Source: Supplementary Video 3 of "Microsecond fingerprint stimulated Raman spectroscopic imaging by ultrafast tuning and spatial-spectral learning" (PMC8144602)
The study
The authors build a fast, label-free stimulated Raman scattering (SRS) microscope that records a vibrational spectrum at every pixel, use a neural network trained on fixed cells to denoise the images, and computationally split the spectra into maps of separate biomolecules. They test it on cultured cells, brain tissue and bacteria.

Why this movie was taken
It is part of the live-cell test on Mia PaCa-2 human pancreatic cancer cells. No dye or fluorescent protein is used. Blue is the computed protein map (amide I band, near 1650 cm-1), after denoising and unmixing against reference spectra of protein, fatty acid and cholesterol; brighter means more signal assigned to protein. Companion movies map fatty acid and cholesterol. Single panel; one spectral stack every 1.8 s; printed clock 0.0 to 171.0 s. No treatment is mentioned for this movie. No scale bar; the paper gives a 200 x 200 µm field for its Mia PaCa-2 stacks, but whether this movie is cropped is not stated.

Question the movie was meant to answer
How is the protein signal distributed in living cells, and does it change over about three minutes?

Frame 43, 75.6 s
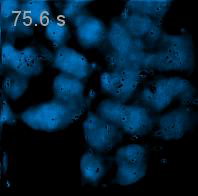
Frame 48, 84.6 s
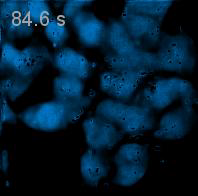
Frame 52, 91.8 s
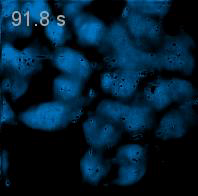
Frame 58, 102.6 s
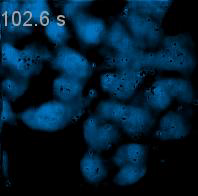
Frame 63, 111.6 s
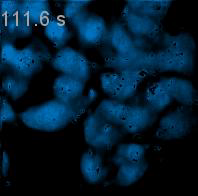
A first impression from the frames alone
Droplets spread apart inside the central cell just before and while it parts from its neighbours. In the frames, the compact inner group of protein-poor points loosens from about 68 s into a spaced string by about 85 s. The protein bridge to the group above thins from about 75 s and is an open gap by about 110 s. The notes record both changes in the plain 1650 cm-1 signal, so they are not only unmixing flicker. The notes treat them separately, but the same cell shows both in overlapping time, and the droplets appear to start first. Established knowledge: actomyosin contraction and cytoplasmic flow can move organelles when a margin detaches. Inference: one mechanical event, such as release of tension or local contraction, may have stirred the interior and pulled the edge in. The upper-left cell's droplets stay fixed, so the stirring is local. One cell and one event cannot exclude coincidence.

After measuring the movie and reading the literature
Real cleft and droplet shift, link unproven
In one of the unlabelled live pancreatic cancer cells filmed, part of its border with its neighbours opens into a narrow dark cleft within about 20 seconds, at about the same time as one fat droplet leaves a small group inside it; droplet groups elsewhere shift as much at other times, so nothing shows that the two are linked.

Cause cannot be tested here: there is one event, one optical plane, no membrane or force signal and no independent recording. The first reader saw droplets spread apart in a central cell as it parted from its upper neighbours, and proposed one mechanical event. Both changes exist in this one cell, both are smaller than stated, and the link is not supported.

The border change is the firmer result. In the un-denoised 1650 cm-1 movie, signal across the left part of the bridge is steady for about 70 s and falls by 90 s to a lower plateau (72 to 52 display units, background about 26). Tissue above does not dim, the bridge to the right persists, and the frame does not drift. It is a partial cleft extending an existing notch, not a cell leaving. The protein map makes it look darker than the raw data do.

The droplets also rearrange in raw, denoised and fatty-acid channels. In a narrow box, vertical spread steps up between about 63 and 76 s. But the wider group was spread at the start, contracted by about 50 s, then loosened, and the step is mostly one droplet moving about 3 pixels away from the cleft. Raw tracks are fastest at 65-74 s, which favours the reader; denoised tracks were as fast at 32-54 s, and other cells' droplets reach that speed at other times. About one in eight control boxes shows a step at least as large, at scattered times. The boxes overlap and the target was chosen after the fact, so this is a guide only.

I then asked whether droplets step near other places that lose signal. They were unusually well timed at 1 of 43 sites in raw and 0 of 42 denoised. That argues against general coupling, but weakly: sites include moving edges and departing droplets, and the test does not single out the target either (rank 0.45 and 0.71).

The two onsets agree within error, so the order is unresolved. Tilting of this cell could produce both changes. My best account is coincidence of two common motions, about 75%.

The paper partly covers this. It calls droplets highly dynamic, and Fig. 2h, which I match to this field, circles this cell as an example of motion blur. The supplementary text adds nothing on live-cell events. Droplet dispersal and mixed motility are established (PMC3692517; PMC13400741), and actomyosin affects droplets in zebrafish embryos (PMC4650301). What is left as new is one timing coincidence.

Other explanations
1. One mechanical event (tension release or local contraction) causes both, about 10%. For: coincident onset, droplet moves away from the cleft. Against: n=1; no cell-wide displacement (tracked droplets at (79,121) and (86,118) shift only 1-2 px over the whole movie); lower margin nearly fixed; no excess coupling at other sites (1 of 43 raw, 0 of 42 denoised; weak test). Cause untested.
2. Tilt or axial movement of this cell changes which droplets and border lie in focus, about 13%. For: single plane; a droplet near (90,119) was tracked at f19-34 before the f39 one. Against: right bridge and surroundings keep brightness. Not testable without z data.
3. Denoising or unmixing artefact, about 2%. Against: raw shows both. Unmixing exaggerates the gap; straight edges in the protein map should not be read as membrane.
4. Laser damage: not tested; the paper says no blebbing was seen.

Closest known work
Nearest: PMC8144602 (source, opened): same cell and droplet motion, shown as an imaging problem; no cleft or coupling. Left as new: only the timing of one partial cleft beside one droplet move.
PMC3692517 (opened, passages): tight droplet clusters loosen in stages after isoproterenol in perilipin-1 HEK293 cells, microtubule- and moesin-dependent. Same kind of dispersal; differs in drug, cell and minutes-long scale; no cell parting.
PMC13400741 (opened, passages): SRS tracking of confined and directed droplet motion in HeLa cells, the directed part microtubule-sensitive; makes spontaneous rearrangement expected; no border event in the passages read.
PMC4650301 (opened, passages): actomyosin turnover affects droplet recruitment in zebrafish embryos; closest support for a mechanical route; different system, no detachment.
PMC10582609 (opened, passages): intermittent droplet jumps in starved cells; no border event in the passages read.
PMC4446796 (search abstract only): droplets disperse on microtubules in starvation.

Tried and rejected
Frame drift as cause (<=0.15 px). Denoising or unmixing artefact as sole cause (present in raw). 'Droplets first, then gap': fitted onsets overlap, so order is unresolved. Full detachment: right bridge intact. First tracker settings found few inner tracks, so tracking was repeated on 3-frame means with a lower threshold. Frame-block correlation as a speed measure did not single out 65-85 s; its lowest raw values, 0.76-0.78, are near 86-101 s. General coupling of signal loss and droplet steps: not found, but the test does not single out the target either, so it cannot exclude coupling.

